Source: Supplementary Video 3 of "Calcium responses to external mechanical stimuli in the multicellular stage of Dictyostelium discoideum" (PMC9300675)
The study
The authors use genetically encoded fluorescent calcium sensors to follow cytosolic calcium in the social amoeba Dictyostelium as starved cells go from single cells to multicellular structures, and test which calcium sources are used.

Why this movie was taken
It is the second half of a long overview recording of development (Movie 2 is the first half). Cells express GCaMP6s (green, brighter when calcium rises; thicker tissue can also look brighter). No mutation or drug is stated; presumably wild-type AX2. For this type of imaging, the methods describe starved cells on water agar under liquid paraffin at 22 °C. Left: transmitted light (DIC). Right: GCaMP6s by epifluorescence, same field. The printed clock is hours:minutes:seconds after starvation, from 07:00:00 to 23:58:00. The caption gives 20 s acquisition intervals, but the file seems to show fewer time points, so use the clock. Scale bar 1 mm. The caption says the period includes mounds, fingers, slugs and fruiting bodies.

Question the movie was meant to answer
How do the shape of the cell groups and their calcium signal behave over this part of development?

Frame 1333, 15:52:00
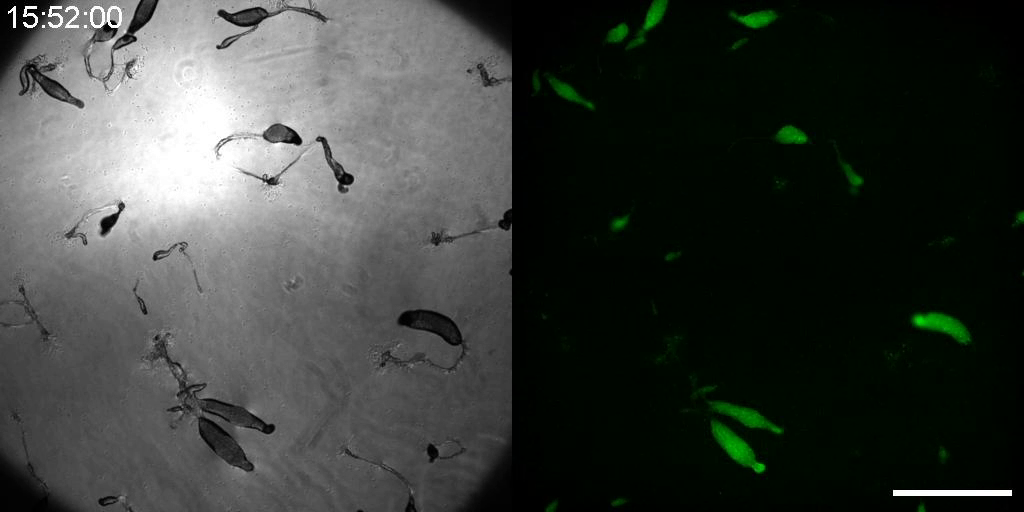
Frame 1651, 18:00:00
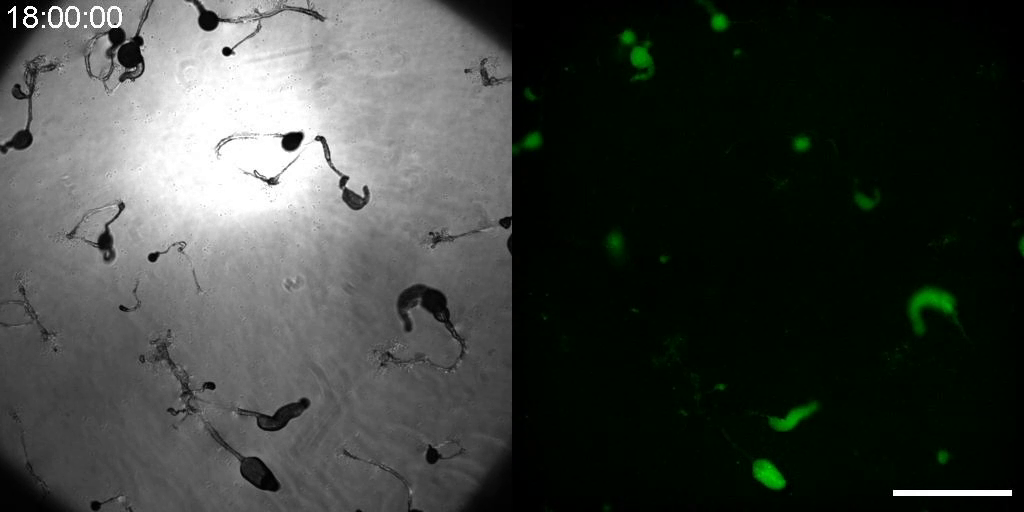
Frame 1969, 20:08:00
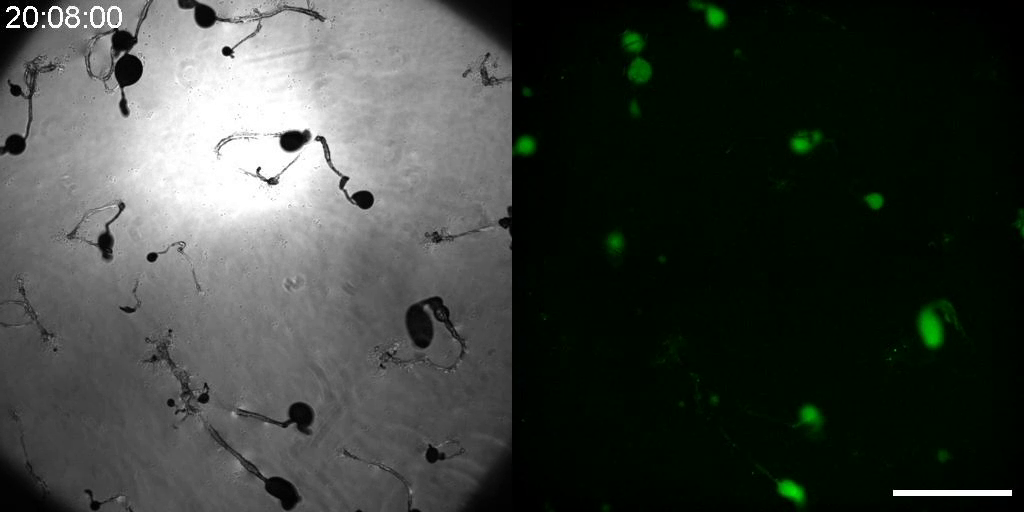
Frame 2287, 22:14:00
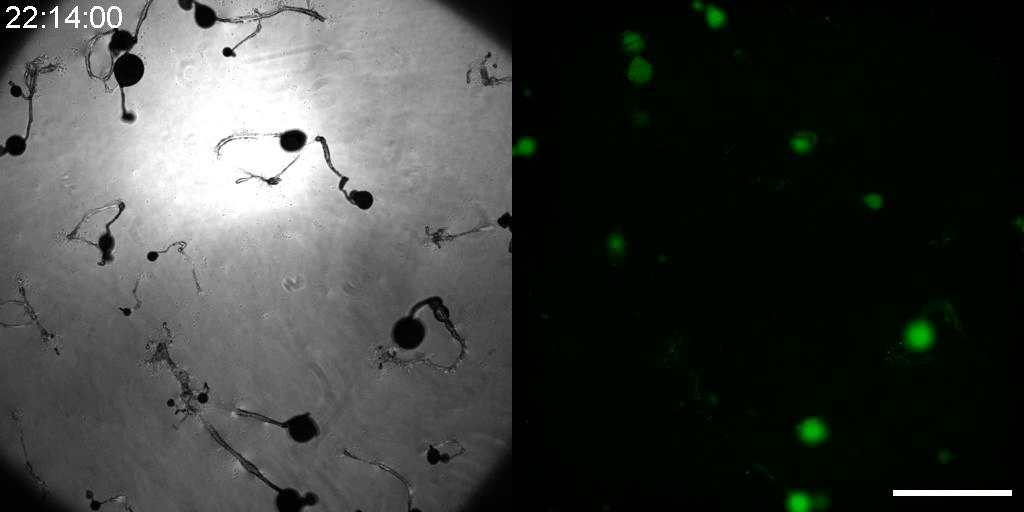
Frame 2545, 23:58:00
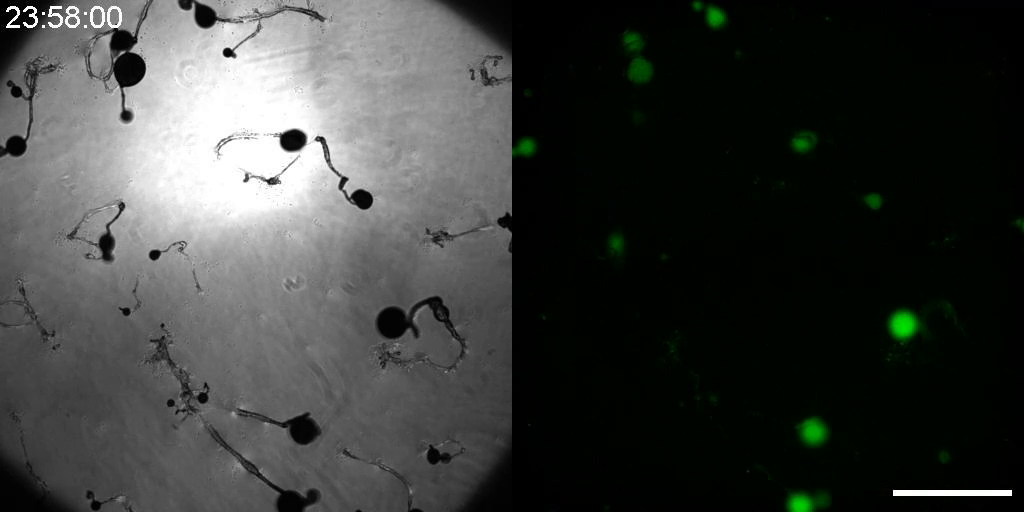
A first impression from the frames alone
Cells left in an abandoned base form a new miniature finger hours after the main bodies left. Seen: by 16:42 a thin looped projection is present at the base that both slugs had left by about 13:18; it stands up as a dark-tipped stub around 19:36-20:08, lies out as a thin finger by 21:02-21:32, changes direction through 23:00 and shortens by 23:28. The notes do not describe it. Established: pieces of slug tissue can regulate and form a new tip. Inference: removal of the dominant tip lets a small residue organise a second round of morphogenesis while neighbouring bodies have rounded up. Elastic recoil of sheath is less likely because the projection lengthens and swings repeatedly.

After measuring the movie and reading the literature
Leftover cells at abandoned bases grow tiny fingers
After slime-mould slugs crawl away from the mound where they formed, cells left behind can push out small living fingers a few hours later, seen at 6 of 11 abandoned bases that could be judged in this one film, though what triggers the regrowth is not tested.

The cause proposed by the first reader, release from a departed tip, cannot be tested in this movie: no tip is removed or added and no marker is present. What can be tested is whether the finger is real and alive.

Two slugs crawled from one mound and left a dark clump joined to two empty slime tubes. At 12:56 nothing projects from it. A shoulder appears at 14:46-15:00 and a clear bud by 15:22, over an hour before the reader's start. It lengthens from about 50 to 250 um, stands up with a dark tip, lies down, turns, and becomes a thicker body joined to the base by a thread, contracting to a blob at 23:28. Drift and repeated frames are excluded.

Faint reporter signal moves with the body in three of four windows; the fourth has a contaminated control. At the left base a similar bud leaves its base, with clearer signal: 4.1 grey levels when present, -0.7 before and 0.15 late. I conclude that living residual tissue made a miniature finger (about 92%). Moving sheath is unlikely.

It is not unique. Of 13 visible bases, two are covered; fingers grow at 6 of the remaining 11, dots at one, nothing at four. This is visual scoring by one observer, and an image-change score failed to separate the groups. Only one of the six was seen to leave its base, and reporter was measured at two. Two round bodies at the lower-middle site are not counted, because small slugs already lay there before the large slug passed.

The mechanism is weaker. About two hours separate the last departure from the focal bud, which fits tip release. But at the lower-middle base buds form from about 14:16 while two large slugs remain attached 0.3-0.5 mm away. Some buds there and elsewhere form among scattered cells. Time to regroup, or late aggregation, is as good an account. Neighbours had not rounded up at onset: the sister bodies were elongated at 15:14-15:36.

The paper does not mention this in the passages and figures opened. Three other movies opened do not reach the stage, so repetition is untestable. The nearest opened paper shows rear parts of broken DIF-1-mutant slugs forming a new tip and fruiting. What is added is a spontaneous example in one film of presumably wild-type cells: a good illustration of regulation, not a new principle.

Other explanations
1. Elastic recoil or moving empty sheath (about 3%). For: hollow outline, attached to a tube, weak reporter. Against: net lengthening, repeated turns, reporter at the body position, and the left finger with stronger signal that leaves its base.
2. Delayed third lobe of the original mound, i.e. tip not new (about 20%). For: bilobed base at 12:20. Against: nothing resolvable projects for about 2 h; 8 um pixels cannot exclude a hidden tip.
3. Late aggregation of scattered single cells as the source (focal about 15%; elsewhere higher). For: loose cells surround every base, and at lower middle, lower left and top right some buds form among them, apart from the clump. Against at the focal base: the finger emerges from the clump and tube.
4. Drift, splice or display artefact (under 1%).
5. Regrowth timed by residue size or regrouping rather than tip release: not separable; the lower-middle site favours it.

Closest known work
Nearest: PMC2726288 (passages read). Slugs of DIF-1-deficient mutants break; the front migrates off and the rear part forms a new tip and generally fruits on the spot (Fig. 2). Same: tissue left by a departing tip regulates and forms a new tip in place. Different: mutant, large fragment of a broken slug. Left as new: spontaneous regrowth from small residues at mound bases of presumably wild-type cells, at 6 of 11 bases in one film, one finger seen to leave its base.
PMC4627915 (passages read): migrating slugs leave prestalk cells in the trail, and sloughed cells can seed colonies on food (it cites Bonner 1953, Sternfeld 1992, Kuzdzal-Fick 2007; not opened). Same: living cells left behind. Different: no new multicellular body described there.
PMC3488011 (passages read): tip inhibits other tips; apical tip removal in Polysphondylium gives secondary tips; in caffeine, ecmA signal returns about 2 h after ablation. Similar delay, but surgery and drug.

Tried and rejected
- Automatic tip tracking locked onto a static thread near (243,172); dropped for hand reading.
- Whole-box green averages showed no clear change at the finger (0.2-0.5 throughout). Base green fell from about 7.5 to 4.2, which may be bleaching, thinning or export.
- Image-change score across bases failed to separate regrowing from inert bases.
- I had first counted two ball-on-stalk bodies at the lower-middle site as products of regrowth. Withdrawn: at frame 876 two small separate slugs lie there and are overrun by a big slug by frame 911, and the side fingers may be these slugs.
- A supposed base at (161,285) shows no clump and was removed from the count.
- A possible second focal bud after about 22:30 is too faint to count.
- 'Smaller residues stay inert' is only an impression: 2 of the 4 inert bases belong to small slugs; residue size was not measured.
- Five literature searches found no paper on spontaneous fingers from mound bases; they cover open titles and abstracts only.

